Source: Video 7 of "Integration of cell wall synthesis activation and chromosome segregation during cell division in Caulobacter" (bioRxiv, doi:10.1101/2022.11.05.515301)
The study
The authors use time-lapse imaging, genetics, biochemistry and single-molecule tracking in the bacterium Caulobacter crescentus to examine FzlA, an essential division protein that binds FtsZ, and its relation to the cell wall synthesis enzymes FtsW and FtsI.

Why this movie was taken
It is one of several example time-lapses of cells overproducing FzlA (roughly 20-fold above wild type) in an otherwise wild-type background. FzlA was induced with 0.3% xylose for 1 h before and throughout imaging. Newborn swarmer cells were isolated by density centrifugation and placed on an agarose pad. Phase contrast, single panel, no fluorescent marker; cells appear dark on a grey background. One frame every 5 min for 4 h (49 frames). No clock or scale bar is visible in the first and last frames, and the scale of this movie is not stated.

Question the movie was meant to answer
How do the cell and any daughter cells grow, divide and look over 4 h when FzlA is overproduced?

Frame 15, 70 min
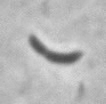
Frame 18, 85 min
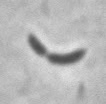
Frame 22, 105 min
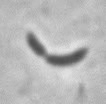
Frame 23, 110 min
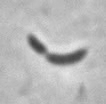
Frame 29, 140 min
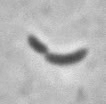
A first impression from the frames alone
Both daughters shrink in one 5 min interval, about 25-30 min after near closure. Both halves grow steadily to 105 min. At 110 min both are smaller, and the shorter one is clearly denser (seen). The background gives a normal division programme as baseline and does not predict a sudden loss of volume. Inference: a membrane or wall breach at the splitting new poles let ions out and turgor fell in both halves. Near-simultaneous failure suggests one shared event at the junction, while the stronger effect in the shorter half could mean a larger leak or a smaller volume. The alternative is a failure after constriction that is set by hydrolases or membrane fission, with no direct role for the inward synthesis step. The earlier notes report similar shrinkage in the other FzlA movies; that cannot be checked from these frames.

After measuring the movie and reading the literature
Both daughter bacteria suddenly shrink together before failing
In 3 of 3 example movies of failed divisions in Caulobacter making too much FzlA, and not in the first division of the one control cell, both daughters stopped growing and became smaller and denser together within 5-10 minutes, as if both had lost internal pressure, before going on to different fates.

Three things could not be tested: whether membranes became leaky, where, and how often this happens in unselected cells. What follows rests on three FzlA-overproducing cells chosen as failures and one control cell.

The cell in Video 7 grows and constricts normally until 105 min. Five minutes later both halves are smaller and denser. Measured at half of each half's own darkness, the short one has lost 20% of its projected area and the long one 6%, after steady gains. A fixed threshold gives 13% and 5%. Integrated darkness falls less than area, which is compatible with water loss. The background neither moves nor blurs. The observation is confirmed.

The step occurs in 3 of 3 failure cells and in both daughters each time. In Video 5 both halves lose about 17% over two intervals; in Video 6 they lose 8% and 13% in one. Afterwards fates differ. Both stay small in Video 5. In Video 6 one resumes growth and the other stays small and dense. In Video 7 the short half fades 35 min later, and the long one, nominally the survivor, never regains normal growth. The control in xylose shows no shared drop through its first division. A high fixed threshold nearly hides the drop in Videos 5 and 6, because a darkening cell enlarges its own contour; the half-maximum measure was run for that reason. Events fall at different times although the movies share one stage jump, and the single neighbour available is unaffected.

Shrinkage is seen. Turgor loss is inferred. A breach at the junction is a further guess: simultaneity and lateness favour it, but no leak or bleb is visible, the lag after neck closure ranges from 5 to 30 min, and losses are unequal. A leak elsewhere while the halves still shared cytoplasm would look alike. Excess wall synthesis as the cause is not tested, and the paper found no lethal divisions with hyperactive FtsW/FtsI alone.

The paper counts the deaths and shows these same cells in Fig. 6A without describing or plotting shrinkage. The nearest opened paper, PMC5509375, reports shrinkage on permeabilisation and earlier attack on septating cells in E. coli under LL-37. What is left as new is sisters shrinking together in a division-protein imbalance, with one recovering. My literature search was limited. The deciding test is rapid imaging with a potential dye and a compartment marker in unselected cells and empty-vector controls.

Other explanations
1) Focus or threshold artefact, about 3%: the fixed-threshold weakness was real (see details) but own-half-maximum area and length agree, and the background is steady. 2) Field-wide osmotic or pad change, about 3%: events fall at 95-100, 140 and 110 min while all four movies share one stage jump (-0.9, -7 px; that this means one session is inferred); the one neighbour available, in Video 5 and cut by the border, neither shrinks nor darkens (109 to 115 px; 88 to 90). No neighbour exists in Videos 6 and 7. 3) Ordinary separation, about 5%: in Video 1 half-maximum steps are -0.2 to +8.1% through division with no shared drop; one single-half dip of -4.8% occurs at the 60% cut-off at frame 30, not shared and not seen at 40-50%. Only one control cell. 4) Whole-cell leak or depolarisation while the halves still share cytoplasm, about 20%: explains simultaneity equally well, timing less well. 5) Hydrolase or membrane-fission fault versus excess septal synthesis as upstream cause: cannot be separated; hyperactive ftsWI* alone gave no lethal divisions, against excess synthesis alone.

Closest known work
Nearest: PMC5509375 (opened, passages): E. coli under LL-37; outer-membrane permeabilisation coincides with moderate shrinkage, cytoplasmic permeabilisation with more, 'presumably due to loss of osmolytes', and septating cells are attacked earlier. Same: abrupt shrinkage marking envelope breach and weakness during septation. Left as new: no external agent, a division-protein imbalance, both sisters shrinking together, and one sister recovering in 1 of 3. PMC3869158 (opened, passages): after hypo-osmotic shock some cells leak yet stay phase dark, others burst, with proposed resealing; different trigger. PMC5607218 (opened, passages): Caulobacter terminal inner-membrane fission is rapid and ftsE mutants stall with open thin connections; no shrinkage in the passages returned. PMC8372035 (opened, passages): beta-lactam bulging and lysis. PMC10336132 (opened, passages): DipM loss, blebbing. PMC5760450 (opened, passages): FzlA and constriction rate.

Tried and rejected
Focus, registration, compression frames, threshold choice, field-wide shift, neighbour change and normal separation were tested; none explains the step. Fixed high thresholds hid the drop in Videos 5 and 6 and were replaced by an own-half-maximum edge. Late darkening in Video 1 (frames 48-49, minimum 61, pair area flat at 1025, 1036, 1034 px) lies in a crowded touching group and cannot be scored, so the control covers one division only. Neck darkness cannot separate a closed neck from a thin open one. The first reader's 25-30 min lag holds in Video 7 but not generally (10-15 min in Video 5, 5-10 min in Video 6).

